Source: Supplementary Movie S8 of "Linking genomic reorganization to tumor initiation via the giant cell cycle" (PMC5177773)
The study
The authors treat human ovarian cancer cell lines with paclitaxel, a drug that disables the mitotic spindle, and use live-cell time-lapse recording to follow nuclei, spindles and cell cycle phase in single cells, including polyploid giant cancer cells.

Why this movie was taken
It is the no-paclitaxel control for the cell cycle reporter series. Hey ovarian cancer cells carry FUCCI (fluorescent ubiquitination cell cycle indicator): a red fluorescent protein fused to Cdt1 and a green fluorescent protein fused to geminin. By the paper's key, red means G1, yellow means the G1 to S transition, green means S, G2 or early M, and colourless means late M to early G1. There is a single panel, with fluorescence overlaid on a grey transmitted-light view of the cells. One frame every 15 min, about 22 h in total; no clock is printed. Scale bar 20 µm.

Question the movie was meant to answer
In untreated cells, how do reporter colour, nuclear shape and cell number change over time, and how do they relate to each other?

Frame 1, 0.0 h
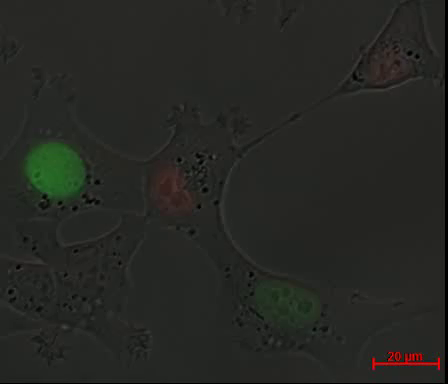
These Hey ovarian cancer cells are cycling without drug, and FUCCI reports on the two ubiquitin ligase systems that restrict DNA replication to once per cycle. From other work, Cdt1, which helps license replication origins, accumulates in G1 and is destroyed once S phase begins. Geminin, its inhibitor, accumulates through S and G2 until APC/C destroys it from late mitosis into G1. The control therefore asks whether geminin build-up leads to mitotic rounding, division into two cells and a return to Cdt1 in each daughter, the sequence against which paclitaxel-treated cells can be judged.

The population is unsynchronised. One cell holds abundant geminin reporter in a smooth, oval nucleus about 18 µm across, so it is probably in late S or G2 and a good candidate to divide. A second has weaker geminin signal around distinct nucleoli, perhaps earlier in S, although expression can also vary between cells. Two cells with smaller nuclei carry the Cdt1 reporter and are in G1. A cell crowded against the bright one's lower side has a visible nucleus but almost no reporter; being flat, it may be in early G1 or simply express FUCCI poorly. All are spread and attached, and reporter confined to the labelled nuclei indicates intact nuclear envelopes: none of these is in mitosis.

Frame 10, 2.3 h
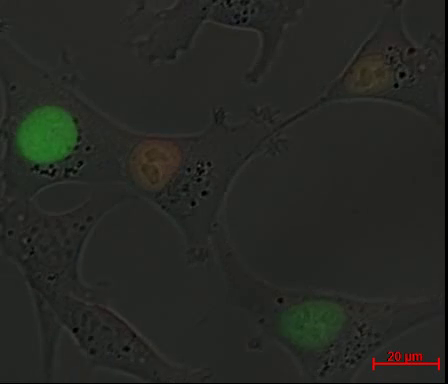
The two G1 cells are crossing the G1 to S boundary. The geminin reporter builds up in both while the Cdt1 reporter persists, so their nuclei move from Cdt1 alone to a mixed signal over about two hours, with the outlying cell slightly ahead. From other work, geminin becomes stable when Emi1 and cyclin-CDK activity shut off APC/C-Cdh1, whereas Cdt1 lasts until SCF-Skp2 removes it; the overlap is the lag between these switches. Their near synchrony, and the thin process linking them, would fit sister cells, but that is a guess.

The geminin-rich cell keeps its high signal while its nucleus becomes rounder and its nucleoli harder to see. It is probably still in late S or G2, since the reporter stays nuclear and the cell remains spread. The weaker geminin cell brightens only slightly. The reporter-poor cells stay dark, so early G1 and poor expression remain unresolved. The cells crawl and change shape, but none divides.

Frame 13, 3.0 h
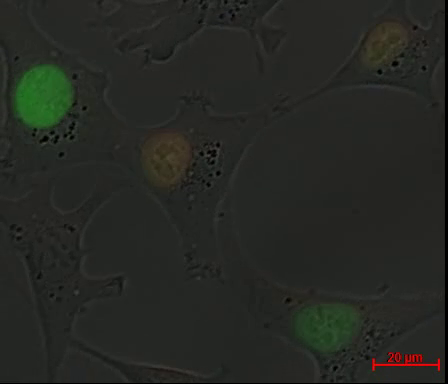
The two cells at the G1 to S boundary continue through it. In the central cell, geminin gains on Cdt1, moving its mixed nuclear signal closer to that of the outlying cell, which still leads slightly. Cdt1 has not cleared from either nucleus, so APC/C-Cdh1 is probably already restrained while Cdt1 destruction is incomplete. FUCCI reports these degradation switches, not DNA synthesis itself, so the exact start of replication stays unknown.

The geminin-rich cell still holds its reporter inside a sharply bounded nucleus and remains spread, so it has not entered mitosis. Its nucleus is slightly elongated again, so the rounding I noted earlier was a passing shape change, not a step toward division. The weaker geminin cell holds steady.

Motility continues alongside these phases: the reporter-poor cell beside the geminin-rich one pushes out a ruffled protrusion, probably actin-driven, and the spindle-shaped reporter-poor cell crawls largely out of view. Its departure is not a cell loss.

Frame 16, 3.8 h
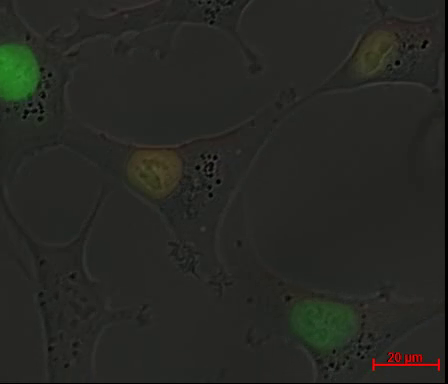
The central cell's switch from Cdt1 to geminin moves on: its nuclear signal becomes more evenly mixed, while the outlying cell, still ahead, tips further toward geminin. That outlying nucleus still contains some Cdt1, so the overlap in these cells has now lasted well over an hour, consistent with gradual turnover of the Cdt1 reporter rather than an abrupt loss. The faint fringe along some cell edges is probably optical, not Cdt1 leaving the nucleus.

The geminin-rich cell stays in interphase while migrating: its intact nucleus travels roughly 12 µm in 45 minutes and is now partly out of view, so any division may be missed unless it returns. As it moves off and the reporter-poor cell below draws away, the gap between them widens. The central cell's free edge becomes a smooth, concave arc against its nucleus, suggesting actomyosin tension between adhesions. The outlying nucleus gains a fold, probably from similar mechanical strain rather than mitosis. The weaker geminin cell is essentially unchanged.

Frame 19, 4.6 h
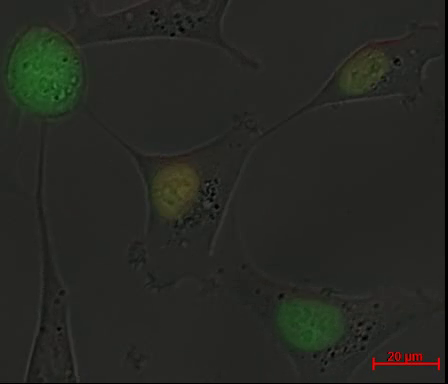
The geminin-rich cell has entered mitosis, confirming it was close to division; its rounding has brought it back into view. Its reporter is still confined to a sharp nucleus at 4.0 h but fills the whole cell by 4.3 h, so the nuclear envelope broke down within about 15 minutes, probably driven by cyclin B-CDK1. The signal dims largely because the same geminin is diluted into a larger volume, though some loss cannot be excluded. Its persistence suggests APC/C has not yet removed geminin, placing the cell in prometaphase or metaphase; chromosomes and spindle are not resolved.

By 4.6 h, the cell has rounded to about 22 by 27 µm, with cytoplasmic granules spread through it. In other cells, adhesion loss, cortical actomyosin and osmotic pressure drive this rounding. Thin strands still tether it to neighbours. The two G1 to S cells retain mixed Cdt1 and geminin signals, and the weaker geminin cell stays in interphase.

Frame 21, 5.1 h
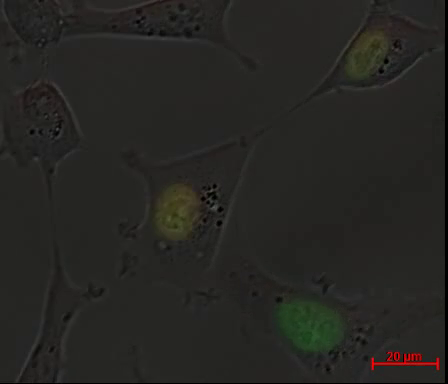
The geminin-rich cell has divided, completing the geminin build-up, rounding and division sequence. At 4.8 h it is still round but clearly dimmer: its summed geminin signal falls by roughly 40% within 15 min without further swelling, while the geminin-positive neighbour keeps its signal, so this loss probably reflects destruction beyond the earlier dilution. By 5.1 h two reporter-negative cells flank its former position, about 30 µm apart. From other work, correct spindle attachment silences the checkpoint and lets APC/C-Cdc20 destroy geminin, securin and cyclin B, triggering chromosome separation and mitotic exit. Separation falls within one 15 min gap, so anaphase and furrowing go unseen; envelope breakdown to two cells takes roughly 30 to 60 min.

The lower daughter is already flattening and extending processes, one along a strand toward the cell below; a faint thread toward its sister may be the midbody bridge. Neither shows clear nuclear Cdt1, consistent with late mitosis or early G1. The central cell retracts its tether to a blunt tip. Both G1 to S cells stay mixed.

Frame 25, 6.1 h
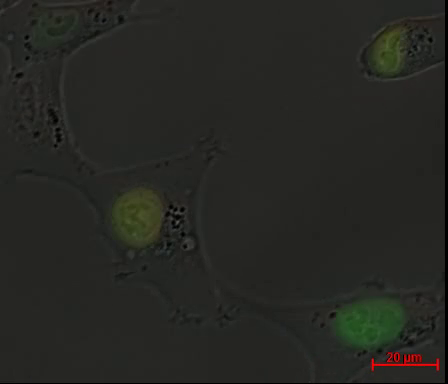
The visible lower daughter is leaving mitosis and settling into early G1. It spreads from a compact body into a flat cell, and by 5.8 to 6.1 h an oval nucleus is discernible, so the envelope has probably re-formed. That nucleus carries neither reporter: APC/C-Cdh1 probably keeps geminin low, while Cdt1 has yet to accumulate to visible levels. Its strand to the cell below is gone by 5.3 h, and it now contacts the central cell. Its sister leaves view, so abscission remains unconfirmed. A faintly geminin-positive cell appears above by 5.8 h, but its lineage is uncertain.

The process joining the two G1 to S cells gives way between 5.3 and 5.6 h; the outlying cell pulls in its tail and rounds its rear, probably by actomyosin contraction. Both nuclei shift further toward geminin without fully clearing Cdt1. The outlying nucleus is also deeply folded, so compaction may contribute to its brightness. The geminin-positive neighbour remains in interphase, brightening modestly as it migrates.

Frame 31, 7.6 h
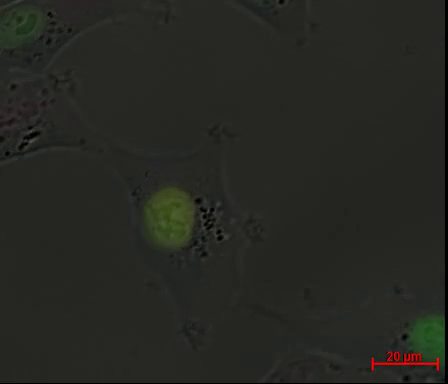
The daughter cell is probably beginning to restore Cdt1: a faint reporter signal appears over its nuclear region by 7.6 h, about 2.5 h after division. Geminin stays undetectable there, as expected if APC/C-Cdh1 remains active in G1. The signal is weak and patchy, and the cell lies partly out of view, so later frames must confirm it.

The central cell keeps an intact, smooth nucleus as its balance tips further toward geminin. Some Cdt1 persists, extending the overlap beyond 5 h, so this mixed signal probably reaches well into S phase rather than marking a brief boundary.

The upper geminin-positive cell brightens around prominent nucleoli, consistent with progress through S phase. Its geminin soon after the division makes it unlikely to be the missing sister. The outlying mixed cell leaves view by 6.8 h. The geminin-positive neighbour crawls partly past the margin but about a third of its intact nucleus stays in view; its geminin is now more than twice its starting level, so it is advancing through S or G2. Other cells enter along the margins, so cell number in view reflects migration as well as division.

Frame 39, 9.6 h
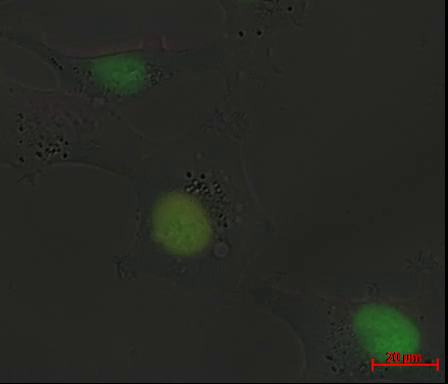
The visible cells continue through interphase, and none rounds up or divides. The central cell still holds Cdt1 and geminin together, more than 7 h after geminin first appeared. Its nucleus widens slightly, perhaps through S-phase growth or flattening, so incomplete Cdt1 removal is not visibly blocking its progress. In HeLa cells with an SCF-Skp2-sensitive FUCCI, double-positive cells range from 2C to 4C DNA content (PMC10958192), so overlap beyond the G1 to S boundary has precedent; slow turnover or high reporter expression could prolong it. A vacuole grows beside this nucleus to about 4–5 µm, possibly a macropinosome.

The daughter's return to Cdt1 remains tentative. Its faint signal is somewhat clearer at 8.3 h, weakens at 8.9 h as the focus changes, but is still present over the nuclear region at 9.6 h, whereas none was there at 6.1 h. Similar edge fringes mean an optical contribution cannot be excluded.

The upper geminin-positive cell migrates inward, its nucleus moving roughly 30 µm. The geminin-positive neighbour, followed since 0 h, turns back from the margin and crawls inward with an intact oval nucleus. Its geminin signal is now roughly three times its starting level, consistent with long accumulation through S and G2. Its return is not a new arrival.

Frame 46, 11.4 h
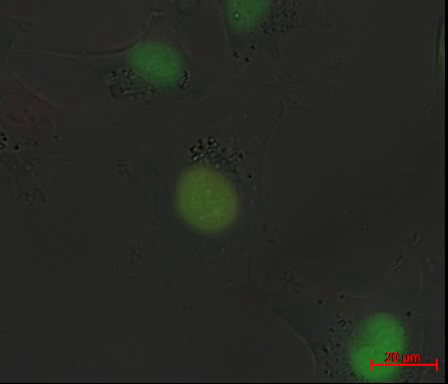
The visible cells remain in interphase. The central cell now holds Cdt1 and geminin together for about 9 h, and the balance no longer clearly shifts toward geminin. Slow Cdt1 reporter turnover remains likelier than a cell paused at the G1 to S boundary, but colour alone cannot separate them. Its intact nucleus becomes rounder and travels about 11 µm, with granules, possibly lysosomes or lipid droplets, gathered ahead of it. The vacuole is gone by 10.6 h, consistent with shrinkage or fusion.

The probable daughter at the margin shows a faint signal that takes on the shape of its oval nuclear region and moves with it through 11.4 h. That strengthens the reading of real but weak Cdt1 and a return to G1.

The lower geminin-rich nucleus becomes indented from about 10.9 h, yet keeps its reporter inside, so this is probably mechanical deformation, not mitosis. Another geminin-positive cell enters above, and a further labelled cell appears at the opposite margin by 11.1 h, so visible cell number rises by migration.

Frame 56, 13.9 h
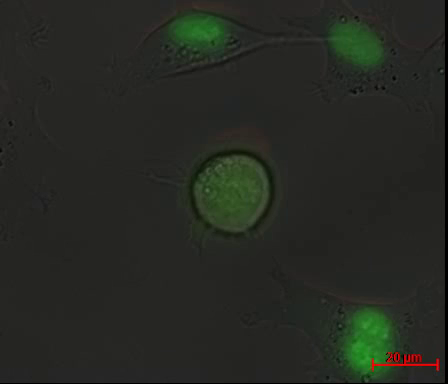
The central cell has entered mitosis while still carrying Cdt1 reporter, so that reporter's long persistence did not mean a cell paused at the G1 to S boundary, the alternative I left open. Geminin gains slightly on Cdt1 until 13.1 h in a round, intact nucleus. At 13.4 h geminin spreads through the still-flat cell while Cdt1 stays mostly over the nuclear region, which probably catches nuclear envelope breakdown under way. The mismatch could reflect slower Cdt1 release or slightly different exposure times.

By 13.9 h the cell has rounded to about 24 µm, tethered by thin retraction fibres. Geminin fills it, suggesting prometaphase or metaphase. Cdt1 is now hard to see, mainly through dilution: summed over the cell it is still about four-fifths of its level before breakdown. Geminin, faint by 0.5–1 h and clear by 2.3 h, was therefore present for about 11–13 h before envelope breakdown, approximating S plus G2.

The probable daughter's faint Cdt1 follows its nucleus until about 12.6 h, strengthening the G1 reading, before it leaves view. Other geminin-positive cells in view remain in interphase.

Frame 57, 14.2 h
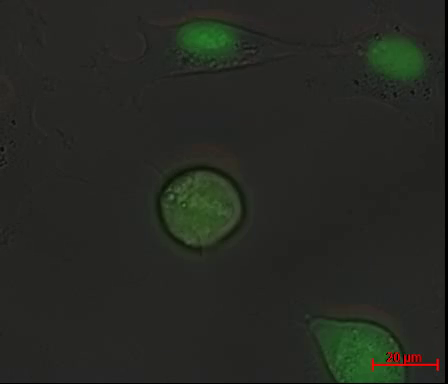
The lower geminin-rich cell has now entered mitosis too. At 13.9 h its geminin still sits in a nucleus, but 15 minutes later it fills the cell at lower intensity, so the nuclear envelope has broken down and the reporter has spread into the cytoplasm. This cell was already geminin-positive at 0 h, so its S and G2 together lasted at least 14 h, longer than in the central cell. The cell is pulling in its flat margins but is still teardrop-shaped, with one pointed end probably held by a remaining adhesion. Breakdown has therefore outpaced rounding, as in the central cell. The earlier indentation of its nucleus did not prevent mitotic entry.

The central cell stays round, about 25 µm across, and keeps geminin throughout with no furrow. APC/C-Cdc20 has probably not yet begun destroying geminin, as expected while chromosomes are still attaching to the spindle. The cell shifts about 11 µm and its retraction fibres become sparse, suggesting weaker anchorage.

Both upper cells keep geminin in intact nuclei and remain in interphase; the process between them thins as the right-hand cell migrates away.

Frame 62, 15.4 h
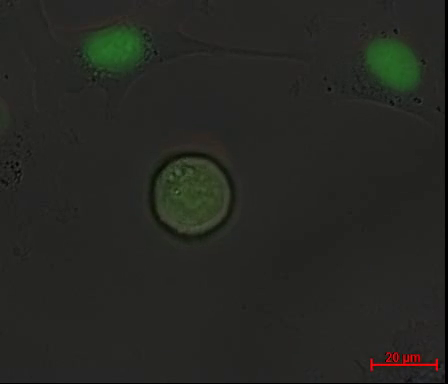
The central cell is being held in mitosis. It stays round, about 25 µm across, with geminin throughout and no furrow roughly 2 h after envelope breakdown, whereas the first dividing cell took 30 to 60 min. The spindle checkpoint is probably still restraining APC/C-Cdc20, perhaps because some chromosomes are not correctly attached; extra centrosomes, common in cancer cells, or light stress could cause this without drug. Geminin dims slightly by 15.4 h while the upper cells stay bright, so slow degradation is possible, but this is not the sharp loss seen before the first division. Vesicles gather on one side, of uncertain significance.

The lower mitotic cell rounds up and is mostly out of view by 14.4 h. Its visible edge still carries dim geminin at 14.7 h, but at 14.9 h a thick-edged, reporter-free body takes its place. The cell had therefore probably destroyed its geminin within 30 to 60 min of envelope breakdown, a normal pace beside the held cell, although its division falls outside the view.

The upper cells remain in interphase. The left one migrates, its nucleus advancing about 28 µm and trailing a long, thin tail.

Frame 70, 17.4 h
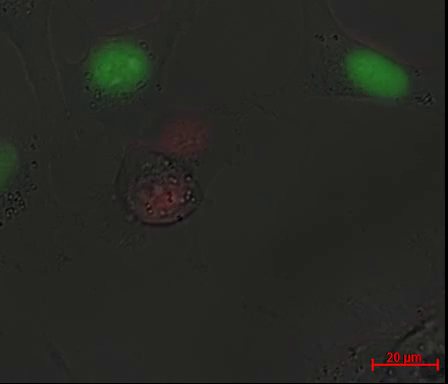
The central cell finally leaves mitosis, so its delay was temporary. Geminin persists at 15.4 h but is nearly gone by 15.7 h while the cell is still round, so APC/C-Cdc20 probably switched on about 2.3 h after envelope breakdown. A weak Cdt1 signal remains as geminin disappears, suggesting that reporter was carried through mitosis rather than made entirely anew.

By 15.9 h the cell has stretched to about 30 µm and is irregular and blebbing. Its Cdt1, diffuse 15 min before, is drawn into a nucleus-sized patch at one end with a weaker signal in the other lobe. This is probably anaphase elongation and attempted cytokinesis, with nuclei re-forming, although no furrow is resolved. It is compact again at 16.2 h, and from 16.4 h a Cdt1 patch lies beside a rounded body about 21 µm across, which holds its own Cdt1. The two signals separate from about 18 to 20–22 µm, which favours two daughters, one flattening quickly and the other staying round until it begins spreading at 17.4 h. Without a clear boundary, a binucleate cell from failed cytokinesis cannot be excluded. Neither passes through an obvious reporter-free phase, unlike the first daughter.

Both upper cells remain geminin-positive in interphase.

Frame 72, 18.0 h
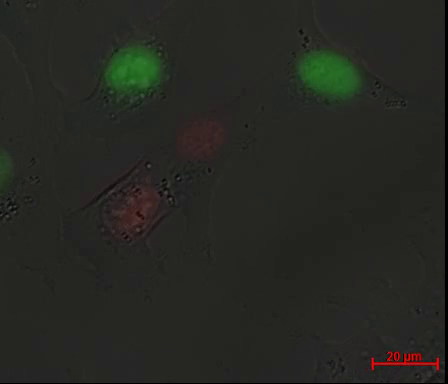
The late-dividing cell's second product is now re-adhering and spreading, which strengthens the reading that the delayed mitosis gave two daughters. The rounded body becomes an angular, flattening cell within about half an hour, with straight, taut edges drawn toward pointed ends, probably as new adhesions form and actomyosin pulls against them. Its Cdt1 signal moves steadily away from that of the already flat partner, from about 20 to 31 µm. A single binucleate cell would not readily stretch its nuclei apart like this, although a clear boundary is still missing. Granules lie between the two, but no midbody or bridge is resolved, so abscission remains unconfirmed.

Both keep Cdt1 over nucleus-sized areas without visible geminin, as expected in G1 with APC/C-Cdh1 active.

The upper geminin-positive cells stay in interphase. The right-hand nucleus advances about 14 µm toward its neighbour, leaving granules behind it, and retains its reporter, so migration continues through S or G2.

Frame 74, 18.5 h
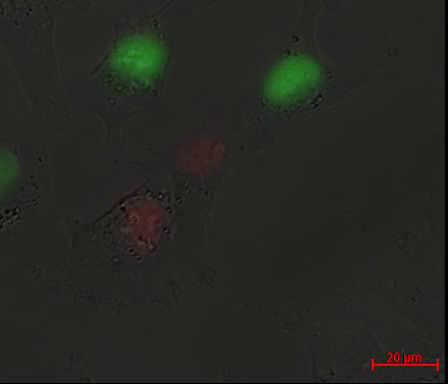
The second daughter now shifts from re-adhering to full spreading. The taut edge on its right side disappears by 18.5 h, its granules loosen into a ring around the nucleus, and a faint ruffled margin appears about 20–25 µm below it. This is probably an actin-driven lamella belonging to this daughter, although the cell boundary is hard to trace. Its Cdt1 signal becomes a more compact, oval patch, consistent with a re-formed nucleus in G1.

The two Cdt1-bearing nuclei have stopped separating: both move in the same direction and end about 28 µm apart, so the steady divergence I used as evidence for two daughters has paused. The granules between them disperse, but still no bridge or clear boundary is visible.

The right-hand geminin-positive nucleus advances about 11 µm inward while its long axis turns by roughly 60°, trailing a drawn-out rear. Actin and microtubule motors probably reorient it as the cell migrates. Geminin stays nuclear in both upper cells, so neither has entered mitosis.

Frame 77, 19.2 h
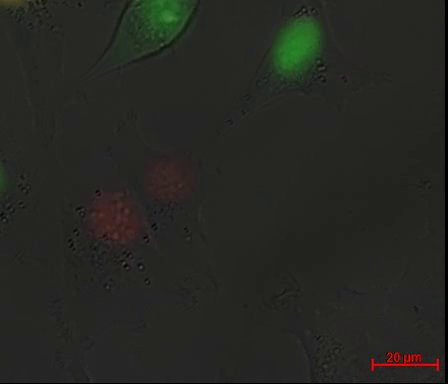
The left-hand upper cell, geminin-positive ever since it came into view at 5.8 h, is entering mitosis, so it has spent at least 13 h in S and G2. Its geminin is still concentrated in the nucleus at 19.0 h, but by 19.2 h it is dimmer there and extends into the tapered cytoplasm, so nuclear envelope breakdown is probably under way, as in the earlier divisions. The margins pull in to give a thick-edged teardrop with its pointed end still attached: rounding has begun but is incomplete.

The right-hand geminin-positive cell remains in interphase. It reverses direction after 18.7 h, its nucleus retreating about 14 µm and drawing its rear into a thin tail.

The two Cdt1-positive nuclei stay in G1 without visible geminin. The lower nucleus broadens and rounds as its granules shift to one side, consistent with continued flattening. The pair converges from about 28 to 20 µm, so the earlier divergence was weaker evidence for completed cytokinesis than I suggested; a faint line beside the lower nucleus may be a cell border, but a binucleate cell remains possible.

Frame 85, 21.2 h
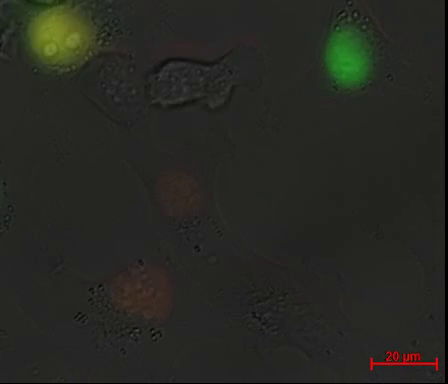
The left-hand upper cell completes mitosis and divides, a third round of the geminin build-up, rounding and division sequence. It is fully round, about 21 µm across, and still geminin-positive at 20.2 h, but by 20.5 h two reporter-negative cells lie side by side. APC/C-Cdc20 probably destroyed geminin within that gap, about 75 min after envelope breakdown began, much faster than in the delayed cell. One daughter flattens by 21.0 h; its sister stays elongated, contorted and blebbing, then shortens and begins spreading, probably as cortical contraction gives way to adhesion.

The two older Cdt1-positive nuclei draw apart again to about 32 µm, each with its own granules and, by 20.5 h, a margin between them. Two daughters now look much likelier than a binucleate cell. Both, the lower more clearly, take on a slight mixed signal from about 20.2 h, so geminin is probably starting to accumulate near the G1 to S boundary, roughly 4.5 h after mitotic exit.

The right-hand geminin-positive cell remains in interphase, and a mixed-signal cell migrates in.

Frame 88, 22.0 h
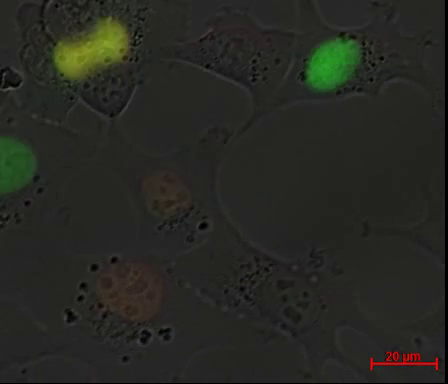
Another cell goes through mitosis at the upper margin. Its thick-edged, rounded body, only partly in view, is filled with geminin at 21.5 and 21.7 h and has lost it by 22.0 h, when round, lobed, reporter-free bodies lie there. APC/C-Cdc20 has therefore probably destroyed geminin, though division itself is not resolved.

The newest daughters are settling into G1. The contorted sister stops blebbing and flattens by 21.5 h, then stretches into a tapered cell with smooth concave edges, so adhesion and traction have probably replaced post-mitotic cortical contraction. The other forms a taut wedge. Neither has clear nuclear Cdt1 or geminin about 1.5 h after division, as in the first daughter.

The older pair becomes more mixed by 22.0 h. Geminin has risen in both since 20.2 h, apart from a dip at 21.5 h when the focus changes, so both are probably nearing S phase.

The mixed-signal nucleus changes from round to dumbbell-shaped within 45 minutes, keeping its reporters inside. It is pinched between the rounded mitotic cell above and the wedge-shaped daughter below, so squeezing is likelier than division; in culture, mitotic rounding can push against confinement (PMC4696517). The right-hand geminin-positive nucleus merely turns, and another enters at the margin.

Without drug, each mitosis followed to its end appears to yield two cells, one after a long delay.

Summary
FUCCI reads two alternating degradation systems: Cdt1 accumulates in G1, and geminin rises from the start of S phase until APC/C destroys it in mitosis. Untreated Hey cells pass through this cycle out of step while migrating. The first geminin-rich cell loses its nuclear envelope between 4.0 and 4.3 h, and by 5.1 h two reporter-negative cells replace it.

The central cell gives the longest record. It carries Cdt1 alone at 0 h, has clear geminin by 2.3 h, and holds both until envelope breakdown near 13.4 h. It stays rounded until geminin disappears at about 15.7 h, then elongates at 15.9 h. Two Cdt1-positive nuclei follow from 16.4 h, each probably in its own daughter, and both gain some geminin from about 20.2 h, suggesting a new approach to S phase.

Two other lineages can be followed. The neighbour already geminin-positive at 0 h enters mitosis at 14.2 h and loses geminin by 14.9 h, mostly out of view. The upper cell, geminin-positive from 5.8 h, enters mitosis at 19.2 h and divides by 20.5 h. A further mitotic cell at the upper margin loses geminin between 21.7 and 22.0 h.

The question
The movie answers it partly. Geminin-rich nuclei are intact and mostly smooth and oval, and stay geminin-positive for about 11–14 h or more before mitosis. Geminin then spreads through a rounding cell and vanishes as one cell becomes two (4.0–5.1 h and 19.2–20.5 h). The first and third pairs of daughters lack clear reporter early on, and one first-pair daughter gains weak Cdt1 from about 7.6 h; the central cell's products show Cdt1 almost at once. That lineage links G1 (0 h), mixed signal (2.3–13.1 h), mitosis (13.4–15.7 h), G1 again (18.0 h) and renewed geminin (20.2–22.0 h). Nuclear shape alone is not a phase marker, because indented and folded nuclei also occur in interphase. Migration confounds cell number, the chromosomes are unlabelled, and only three divisions were followed, one without a visible furrow.

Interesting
Cdt1 reporter persists with geminin for at least 11 h in the central cell and on through mitosis, mostly diluted rather than lost, whereas the other mitotic cells carry none above background. Carry-over may explain why this cell's products skip the reporter-free phase. A mixed signal therefore need not mean a brief G1 to S boundary. Persistence is well supported; its cause, slow turnover or overexpression, is not. A PCNA marker, EdU labelling and a Cdt1 half-life measurement would test this.

The same cell spends 2.0–2.5 h between envelope breakdown and geminin loss, against 30–90 min in the other timed mitoses, yet its products may re-approach S phase within about 6 h. Such delays occur without drug elsewhere: in the untreated Hey cells of Movie S1, two cells divide about an hour after rounding and a third only after about 4 h. In RPE1 cells, mitosis prolonged to about 100 min by centrosome loss leads to arrest through 53BP1, USP28 and p53 (PMC4946878). Hey p53 carries a polymorphism regarded as functional (PMC5355233), so this lineage may escape by another route. I am confident of the delay, less so of S-phase entry. Labelled chromosomes and centrosomes, longer tracking and p21 staining would help.

Interphase nuclei deform strongly: one indented by 10.9 h still entered mitosis at 14.2 h, and another became dumbbell-shaped by 22.0 h between a rounded mitotic cell and a new daughter. Squeezing is probable, lobulation possible. Confocal lamin imaging with DNA content and γH2AX would distinguish these and reveal damage.

